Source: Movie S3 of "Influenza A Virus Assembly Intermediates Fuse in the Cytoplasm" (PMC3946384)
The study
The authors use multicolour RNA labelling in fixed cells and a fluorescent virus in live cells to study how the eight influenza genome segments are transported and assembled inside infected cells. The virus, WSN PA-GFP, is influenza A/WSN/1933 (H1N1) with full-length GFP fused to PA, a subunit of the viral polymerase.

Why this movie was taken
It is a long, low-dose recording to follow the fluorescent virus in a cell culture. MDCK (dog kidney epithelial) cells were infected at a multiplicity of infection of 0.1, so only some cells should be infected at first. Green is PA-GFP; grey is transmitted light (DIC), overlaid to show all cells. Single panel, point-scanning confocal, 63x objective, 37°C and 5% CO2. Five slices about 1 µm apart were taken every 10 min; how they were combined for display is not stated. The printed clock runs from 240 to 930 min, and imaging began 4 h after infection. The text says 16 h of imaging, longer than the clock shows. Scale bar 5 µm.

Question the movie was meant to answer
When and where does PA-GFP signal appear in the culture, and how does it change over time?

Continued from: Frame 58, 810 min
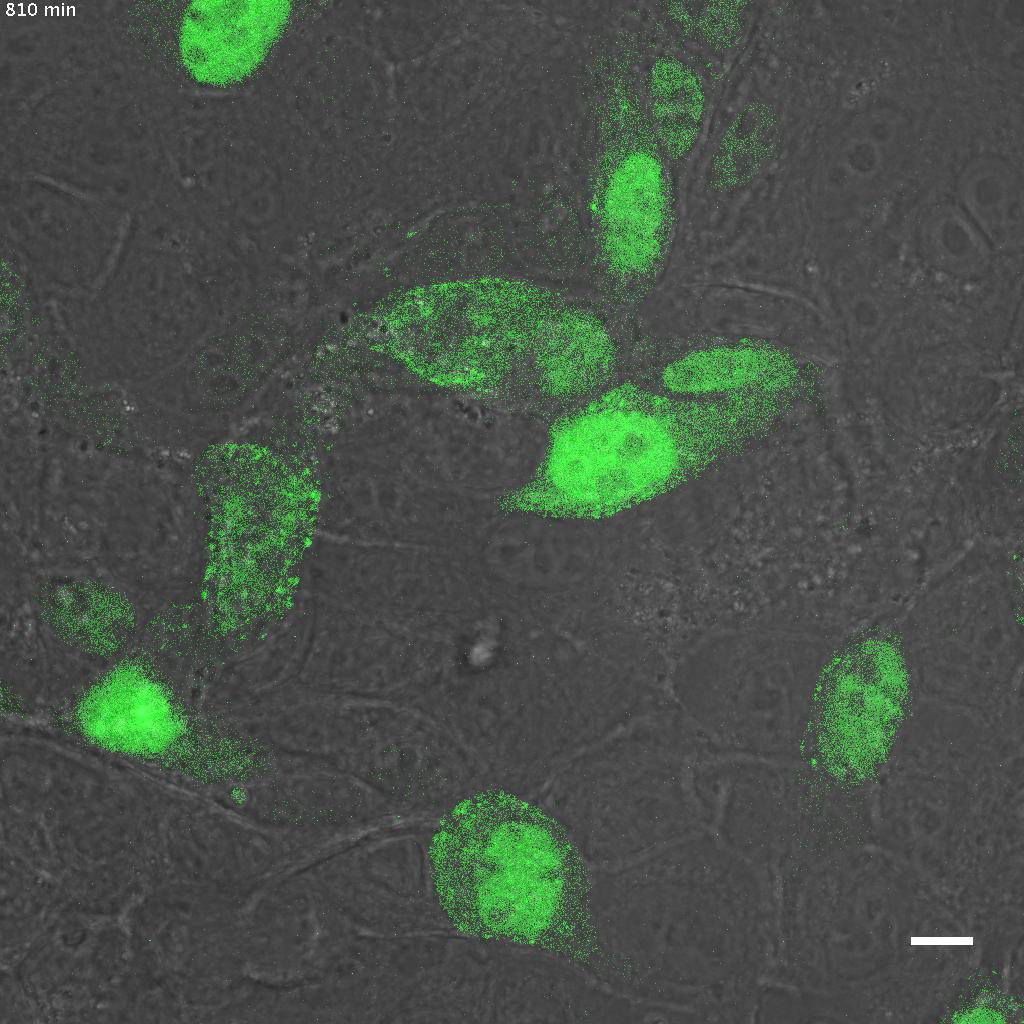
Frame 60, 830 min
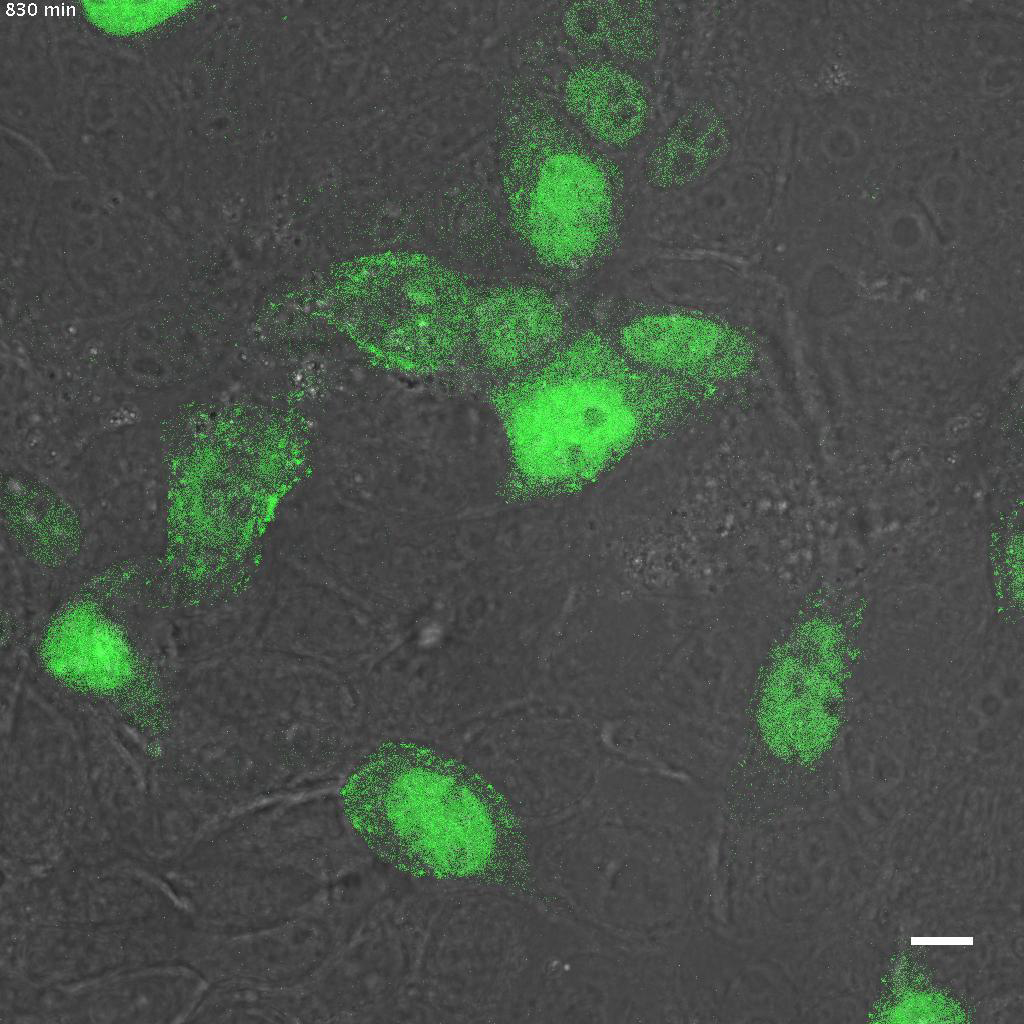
Infected cells keep moving polymerase outward, most clearly in the presumed daughter. The PA-GFP puncta along its right margin gather at 820 min and by 830 include a dense streak a few micrometres long, while those on the opposite margin thin out. Its peripheral vRNP pool is probably regrouping on membranes, though an edge turned parallel to the slices could sharpen the streak.

In the once-triangular-nucleus cell, grainy signal spreads from one side to flank more of a still bright nucleus, as expected for continuing export. The lower-left intense cell draws in its lower tapered end and fills a new upper projection with PA-GFP, so its cytoplasmic pool moves with cell shape. Its nucleus shrinks and dims modestly; as the whole cell reshapes, leaving the imaged slices is as likely as polymerase loss. The lowermost cell keeps a punctate rim.

The rounded body pressed against the upper exporter is the nucleus of the weaker upper-right cell, which has slid alongside; its brightness is unchanged, so its contact adds nothing to the exporter's pool.

The two weak upper-right nuclei persist without clear gain. Labelled cells move the same way by unequal amounts, so sheet flow contributes beyond drift.

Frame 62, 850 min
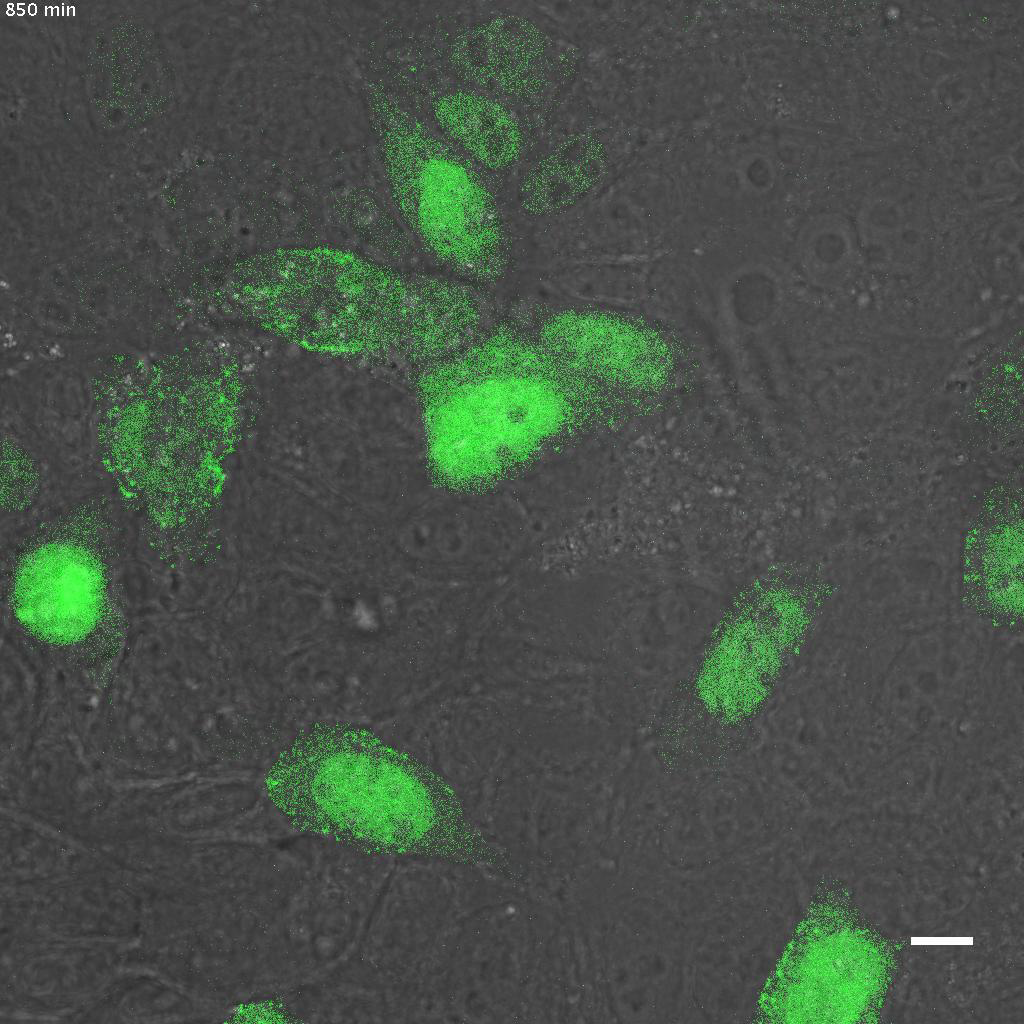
Older infections keep polymerase at their edges, and one nucleus beside them is losing its outline. The weaker upper-right cell's nucleus, pressed against the upper exporter, had kept steady signal to 830 min; by 850 it has dropped by over a third and turned grainy at its border. Its PA-GFP may be mixing into the cytoplasm, but sliding beneath its neighbour or out of focus would look similar.

In the presumed daughter, the dense right-margin streak loosens through 840 min, and by 850 PA-GFP clumps line both margins. Its peripheral vRNP pool therefore keeps regrouping, probably as membrane clusters split and merge, and a steadily growing patch looks unlikely. The upper exporter lengthens and keeps rims on opposite sides while its bright interior patches fade, as expected for delivery outward, although a changed focal level could contribute.

The lower-left intense cell's nucleus rounds up, widens and regains its brightness as its upper projection dims, so its earlier dimming was reshaping or focus rather than polymerase loss. The once-triangular-nucleus cell narrows, its cytoplasmic signal drawn into a tapered end, so crowding or migration moves its cytoplasmic pool.

The two weak upper-right nuclei still show no clear gain. A very faint nucleus at upper left, barely perceptible at 830, is clearer by 850; one small rise is not enough to call import. Other bright cells enter with the leftward-moving sheet.

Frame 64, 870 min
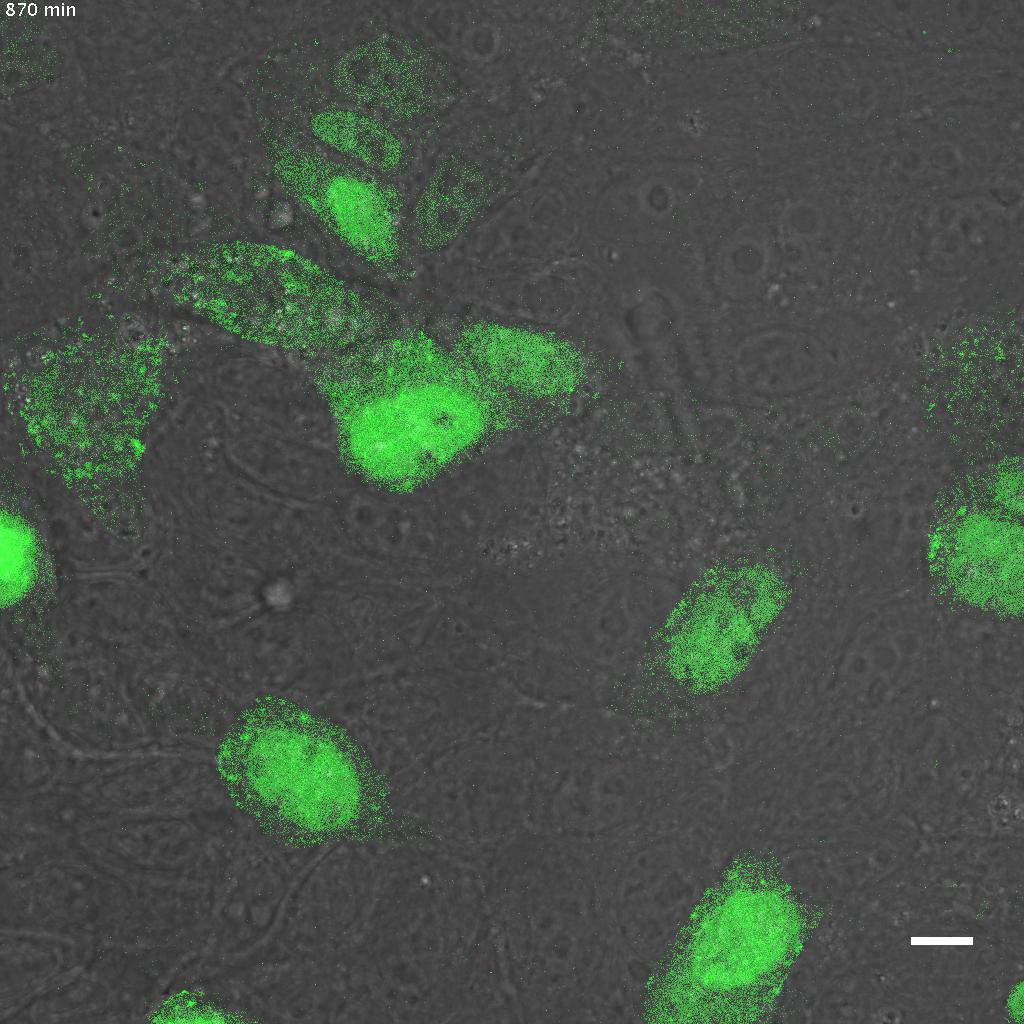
In the two most advanced infections, the peripheral polymerase pool breaks up into puncta across the cell. The upper exporter loses the rim on its lower margin by 860 min; by 870 little of the upper rim remains and PA-GFP puncta cover much of its interior. The presumed daughter also loses its clumps on one side, keeping one compact spot on the opposite edge. vRNP-carrying membranes may be redistributing, but as both cells change together, a different level of the curved cell surface could explain much of it; neither shows that virus has been released.

The weaker cell's nucleus beside the exporter stops being distinguishable by 870, its place taken by dilute grainy signal continuous with the exporter's. Loss of the nuclear boundary, overlap by the exporter and a focus change all remain possible.

Elsewhere nuclear pools remain strong, in the intense cells and in the lower cell, whose tapered tail shortens as it rounds, with puncta kept around its nucleus. Export therefore still has not emptied these nuclei.

The weak upper-right nuclei gain nothing, and the faint upper-left nucleus does not brighten, so early import there is unsupported. Most cells and debris shift about 5-8 µm leftward, but the right-centre cell moves only about 3 µm, so it probably moves relative to its neighbours.

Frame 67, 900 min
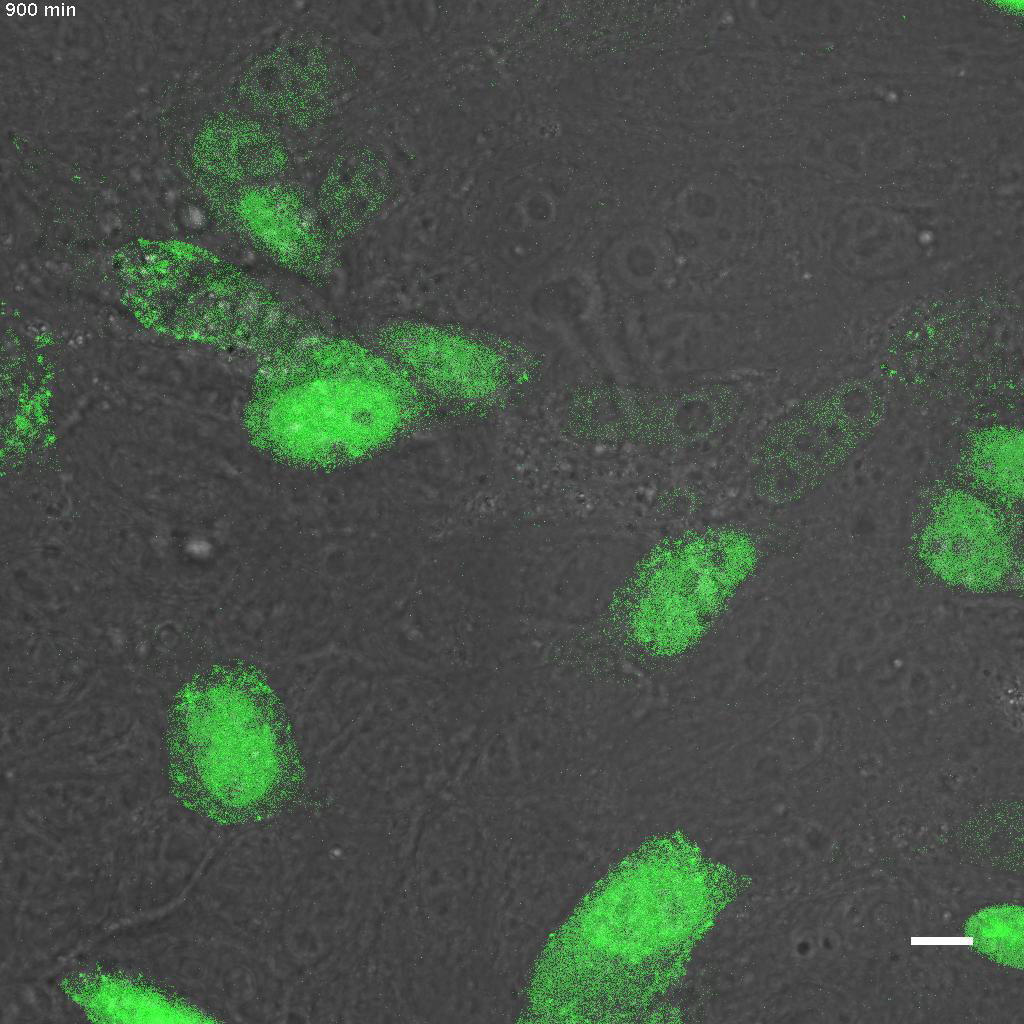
Early polymerase import is now probably under way in cells that were already in view. Near the granular patch above the right-centre cell, nuclear PA-GFP is barely detectable at 880 min, faint at 890 and clear by 900, in one oval nucleus and an elongated profile that may be one nucleus or two. Both have distinct nucleolar voids. A progressive rise in adjacent cells nearly fifteen hours into infection fits second-round spread, although late first-round expression or focus recovery remains possible. Weak nuclei entering at the right edge do not count as new infection.

The presumed daughter regains thick marginal clumps by 890 as it leaves view, so its peripheral vRNP pool was not lost; focus or regrouping better explains the earlier dispersal. In the upper exporter, puncta gather toward the end away from the intense cell, around a dark interior that may be a depleted nucleus or vacuoles. At its other end, where the weaker cell's nucleus had been, refractile granules now lie in dilute signal and no nucleus reappears; that cell may be degenerating, or may be overlain by the exporter.

The lower-left cell turns but keeps puncta around a loaded nucleus. Near the right edge, one cell's marginal puncta fade, through redistribution or focus.

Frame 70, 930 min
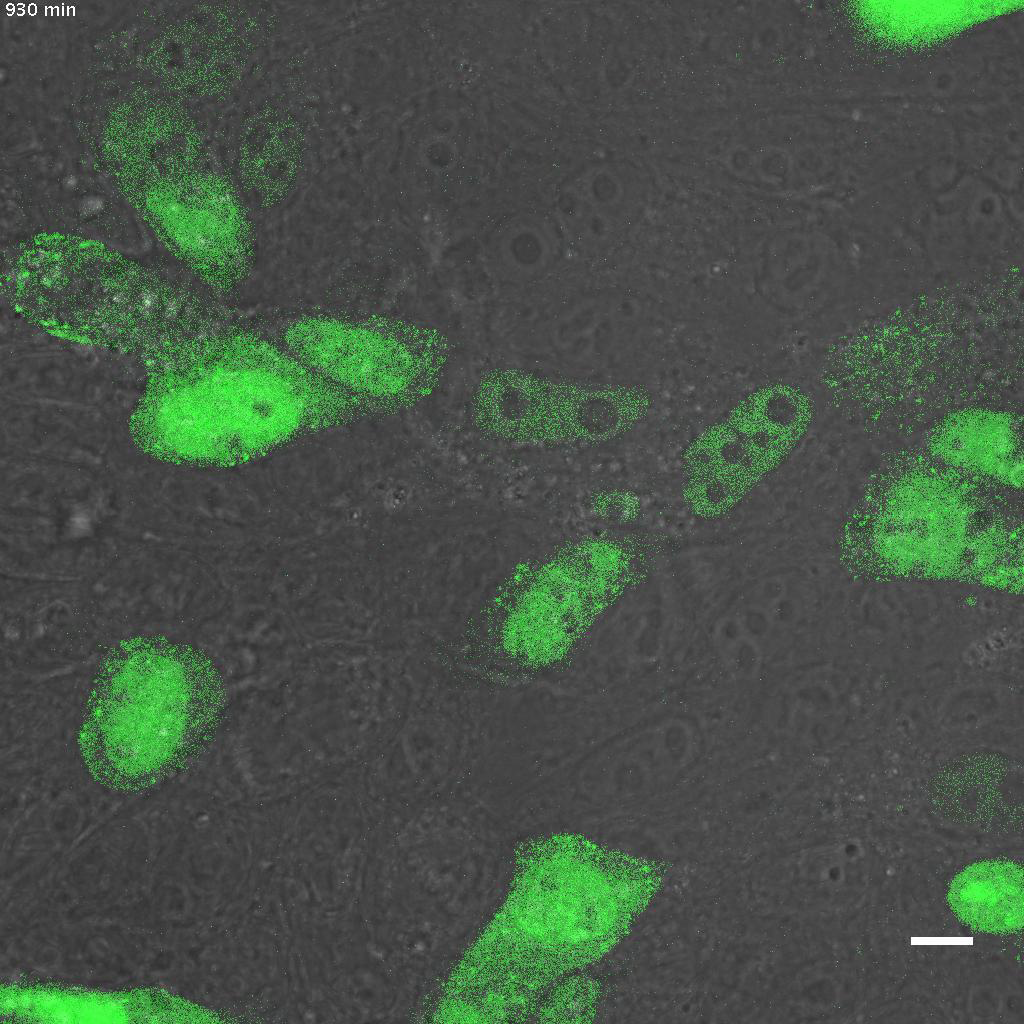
Early polymerase import is now more convincing in the two cells beside the granular patch. Both nuclei gain PA-GFP at each step from 900 to 930 min, about threefold overall, the oval one most, and signal fills the nucleoplasm around sharp nucleolar voids with little outside. Nearby advanced nuclei show no matching rise, so a shared focus change explains less, although sharper voids suggest focus contributes. Second-round infection remains likely but unproven. The elongated profile is continuous between its voids, favouring one nucleus. A ring-like body about 4 µm long also brightens; it may be a micronucleus or a nuclear tip.

The right-centre cell keeps fine puncta along one side of a loaded nucleus throughout, most extensive at 930 min, probably exported vRNPs. The upper exporter keeps marginal patches, and the dim right-edge cell regains puncta, so its earlier fade was not lasting loss.

By the end, cells at early import, export and peripheral accumulation coexist with many dark nuclei: infection remains asynchronous and incomplete in this field, and release was never directly visible.

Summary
Influenza polymerase works in the host nucleus, so PA-GFP there reports imported PA; later cytoplasmic puncta probably report exported vRNPs on membranes, as other work shows for Rab11 carriers [PMC3120830]. The MDCK sheet showed no clear cellular PA-GFP at 240 min. One partial nucleus appeared by about 320-330 min, and others filled from 350-410 min, sparing presumed nucleoli. Cytoplasmic puncta, often on one side of the nucleus, were detectable from about 400-420 min and plain by 500-510 min. The clearest single-cell sequence had nuclear filling from about 350 min that levelled off near 480 min, when nearby grains first appeared. Some nuclei stayed bright for hours during apparent export, whereas one rounded exporter had a darker interior than cytoplasm by 630 min. Puncta marked cell margins from about 690-710 min and repeatedly regrouped. One more nucleus filled progressively from 750 to 810 min and two others from 880 to 930. Throughout, cells moved, reshaped and entered or left view, and many remained dark.

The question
The movie answers this partly. PA-GFP appears first in scattered nuclei (320-410 min), then also as cytoplasmic puncta (410-510 min), and later at the margins of some cells (710, 810 and 930 min). Cells differ in timing by hours, so early and late patterns coexist. The 600 min frame shows nuclear and cytoplasmic stages side by side; 790-810 and 930 show newly filling nuclei beside advanced infections. The order is clear in only a few tracked cells, but it matches live imaging of a tagged PB2 and NP in other cells: nucleus, then cytoplasm, then plasma membrane [PMC4792379]. Spread is unproven, because migration changes which cells are counted and late first-round expression could resemble second-round infection. PA-GFP alone cannot identify vRNPs, focus affects puncta and rims, and release is not visible.

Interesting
1. An infected cell's nuclear signal broke into patches at 590 min, the cell rounded up by 600 with dilute PA-GFP and looked two-lobed by 650, yet no bright nucleus returned and one body remained traceable after 760. The neighbouring exporter, also rounded, formed a cleft at 640-650 min that closed by 670. Infection may allow mitosis but disturb cytokinesis or nuclear re-import; influenza M1 is reported to block cell-cycle progression [PMC8744269], so division would be notable. Confidence is low to moderate; image a histone marker, nuclear-envelope marker and membrane dye.

2. Nuclear pools differed strongly: some stayed bright beside puncta for hours, while the upper exporter showed no bright nucleus and another cell's nucleus faded into dilute signal at 840-870 min. Free polymerase may be retained, as tagged PB2 is late in infection when vRNPs have largely left the nucleus [PMC4792379]; division, degeneration or focus could explain the losses. I am fairly confident of the difference, not its cause. Photobleach or photoconvert nuclear PA, block export with leptomycin B, and label segments by FISH.

3. At 600 min, a PA-GFP-containing process tapered toward the rounded infected cell; by 710, several infected cells formed a chain. Direct cell-to-cell transfer is possible, as reported through tunnelling nanotubes elsewhere [PMC5216422, PMC8443049], but chance contact, shared ancestry or local virion spread could explain it. Confidence is low. Test with membrane-labelled co-cultures, neuraminidase inhibitors or neutralizing antibody, and actin disruption.

